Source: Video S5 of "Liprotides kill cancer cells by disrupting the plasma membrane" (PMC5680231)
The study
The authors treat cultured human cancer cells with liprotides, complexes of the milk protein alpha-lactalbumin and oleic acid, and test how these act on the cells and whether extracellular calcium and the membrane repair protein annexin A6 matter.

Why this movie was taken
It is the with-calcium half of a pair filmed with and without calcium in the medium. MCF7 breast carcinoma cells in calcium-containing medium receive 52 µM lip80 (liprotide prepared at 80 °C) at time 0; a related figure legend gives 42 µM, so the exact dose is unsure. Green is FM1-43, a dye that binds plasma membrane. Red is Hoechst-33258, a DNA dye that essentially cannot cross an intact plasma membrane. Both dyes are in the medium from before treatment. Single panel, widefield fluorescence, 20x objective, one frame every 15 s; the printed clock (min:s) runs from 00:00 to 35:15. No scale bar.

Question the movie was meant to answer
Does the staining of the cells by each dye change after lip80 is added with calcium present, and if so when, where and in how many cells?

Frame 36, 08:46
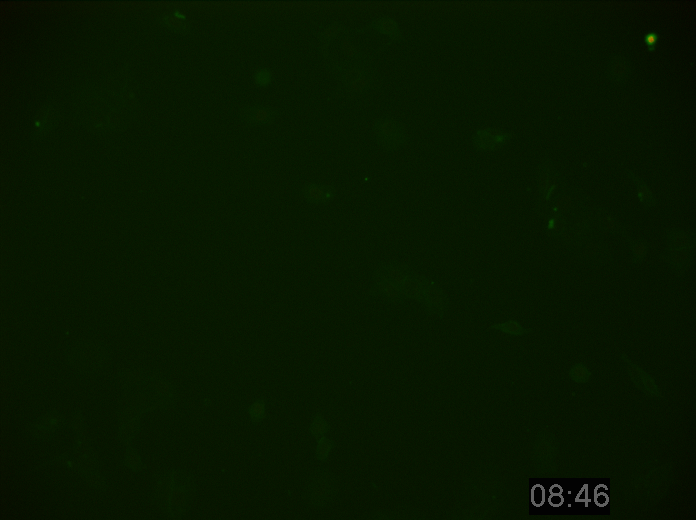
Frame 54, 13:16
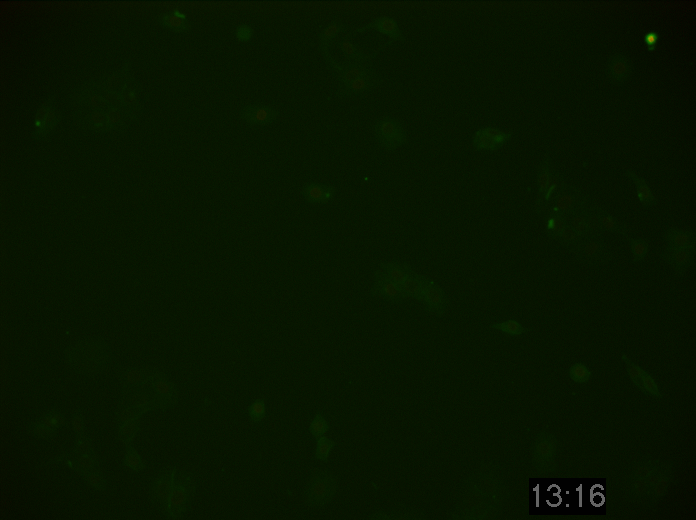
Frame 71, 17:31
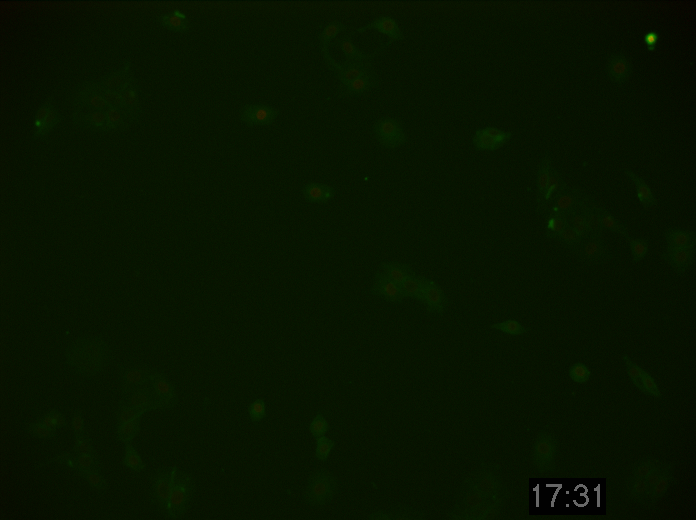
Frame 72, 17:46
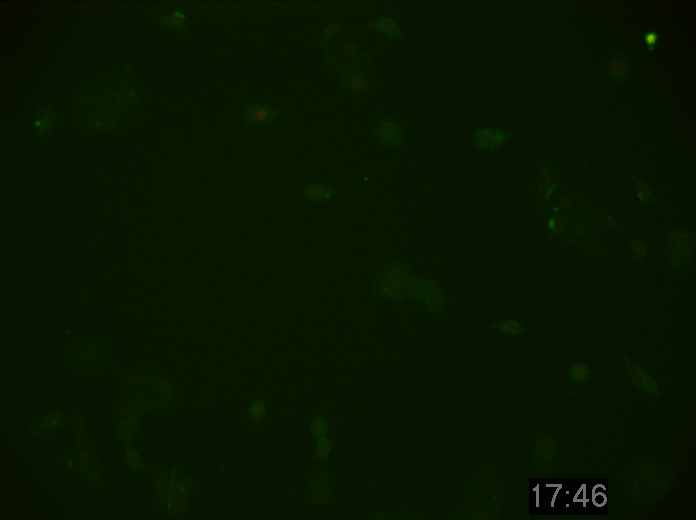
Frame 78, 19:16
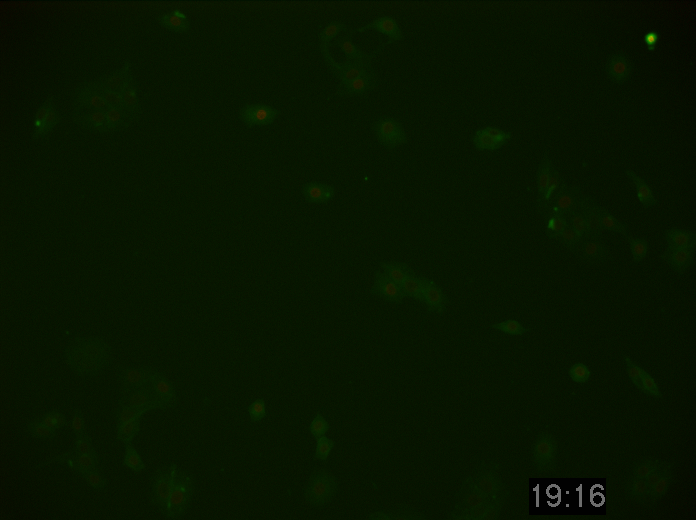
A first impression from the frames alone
Typical nuclear Hoechst grows roughly as the square of time since lip80, as if the leak itself rises steadily. The interval gains in my notes (about x2 from 08:46 to 13:16, x2 to 17:31, x1.25 from 17:46 to 19:16, x1.5 from 19:31 to 23:16, x1.33 from 23:31 to 26:46, x1.5 to 31:01, x1.15 to 32:31, x1.2 from 32:46 to 35:15) multiply to about twentyfold while elapsed time grows fourfold, an exponent near 2. Far from saturation, a constant leak, including constant passive Hoechst passage, would give a straight line. A square law is expected if permeability starts near zero at addition and grows in proportion to time, for example as lip80 keeps delivering oleic acid. Inference: damage accumulates in nearly all cells, so calcium-dependent repair may slow it without holding it at a steady state. The gains are rounded, and display gamma is unknown.

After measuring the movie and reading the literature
Nuclear dye entry accelerates, but not as square
In the one film with calcium, a DNA dye that should stay outside enters the 68 measured nuclei faster and faster after the milk protein-fat complex is added, but the rise is steeper than the proposed square of time, and its cause is untested because no untreated cells were filmed.

What is missing comes first: no untreated Hoechst movie, no linear camera data, no washout, and one field per condition. The cause of the rise is therefore untested.

The first reader claimed that nuclear Hoechst grows as the square of time after lip80. Faster-than-linear growth is real; the square is not. In S5, about 55 of 68 nuclei exceed blank noise by 08:46 while blank patches stay at zero. From then to 34:40 the median rises 48-fold, not 20-fold. Fitted exponents exceed 2.5 in 49 of 68 nuclei and lie near 2 in 10. An exponential fits best in 34, a power law in 19, a lagged square in 13; a delayed line and a pure square win one each, a straight line none. No single law should be claimed. Before 12 min a square fits nearly as well, and a display gamma of 1.4 would bring the exponent back to 2. Noise scaling suggests near-linear display, but weakly.

Flooded S4 nuclei fill in about three minutes and an already stained body levels within five. I infer that slow transport inside the cell is not the cause and that entry through the membrane speeds up. At a higher nominal dose the creep comes sooner, but cells and settings differ. In S6, several nuclei later slow to a near-linear rise, so lasting acceleration is not universal.

The calcium part is unsettled. The level with calcium is not lower up to 16 min, being higher at 6-10 min. Yet the calcium-free rise is steeper: exponent 3.73 in 49 unjumped nuclei against 2.65 in 68. Calcium may thus slow the acceleration. Flooding separates the pair: 64 of 64 nuclei without calcium by 35 min, 0 of 68 with it, though two rose sharply. S2, nominally the same lip80 dose and not labelled calcium-free, floods by 30-35 min, so dishes vary and calcium need not be the only difference. Magnesium is also absent from calcium-free medium.

The creep might not be damage. Hoechst 33258 can enter intact cancer cells through KCa3.1 when cytosolic calcium rises, and HAMLET raises it from stores. Nothing here excludes this.

The source paper shows population PI curves (Figs 2a, 4a,b) and says calcium slows permeabilization; it shows no single-nucleus Hoechst curve. Gradual leak before lysis is known for gasdermin E, and vesicle leakage for HAMLET. What remains new is the curve's shape: a new case of a known kind.

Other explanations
1. Regulated channel entry into still-intact cells (about 15%). FOR: PMC7948979 shows Hoechst 33258 entering PI-negative cervical cancer cells through KCa3.1 when cytosolic calcium rises, also without added external calcium; PMC3591364 shows HAMLET raising calcium mainly from stores. AGAINST: not tested in MCF7 there; 30 µM dye there versus 2 µg/ml here; must keep accelerating for 30 min. Untested here.
2. Constant permeability with nonlinear readout: saturable cytoplasmic binding, failing dye export or DNA changes (about 12%). FOR: nothing here measures or excludes these. AGAINST: must create about 12-fold acceleration.
3. Display scaling as whole cause (about 8%). FOR: gamma unknown; gamma 2.2 with black at background gives n 1.27. AGAINST: noise scaling near linear in two movies, weakly; with black at zero n stays 2.4.
4. Ordinary passive uptake in untreated cells (about 7%). FOR: no untreated movie. AGAINST: expected near-linear; nominal dose comparison; minimal uptake in 20 min with dye alone in PMC7948979, other cells.
5. Exact square law with leak proportional to time (about 3%). FOR: fits nearly as well before 12 min; a lagged square is best in 13 of 68. AGAINST: square from t=0 is best in 1 of 68; the fitted lag drifts from 1.0 to 8.9 min as the window lengthens.

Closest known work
Nearest: PMC5680231 (source, opened): same cells and movies, population PI time courses with and without calcium. Left as new: only the per-nucleus Hoechst shape (accelerating, steeper than square) before flooding.
PMC7948979 (opened, passages): same dye entering intact cancer cells through KCa3.1; differs in trigger, cell type and dye dose.
PMC3591364 (opened, passages): HAMLET ion fluxes within minutes, death unchanged without external calcium; no DNA-dye curve in the passages read.
PMC2826418 (opened, passages): HAMLET makes vesicles leak and oleic acid binds membranes gradually; no nuclear dye kinetics in the passages read.
PMC8720079 (opened, passages): gasdermin E pores form gradually before DNA-dye staining; same idea, different agent, hours.
PMC3770648, PMC6114908: not opened, abstract openings only.

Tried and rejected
Exact square from addition: best in 1 of 68. Straight line 0 of 68, delayed line 1 of 68. Brightness steps as the cause. Drift after frame 29. Background drift: blanks flat. S1 and S2 as replicates of the creep: clipped. My earlier reading that calcium leaves the creep unchanged: withdrawn, since the calcium-free rise is steeper. Literature search for a published power law of dye entry: none matching found.

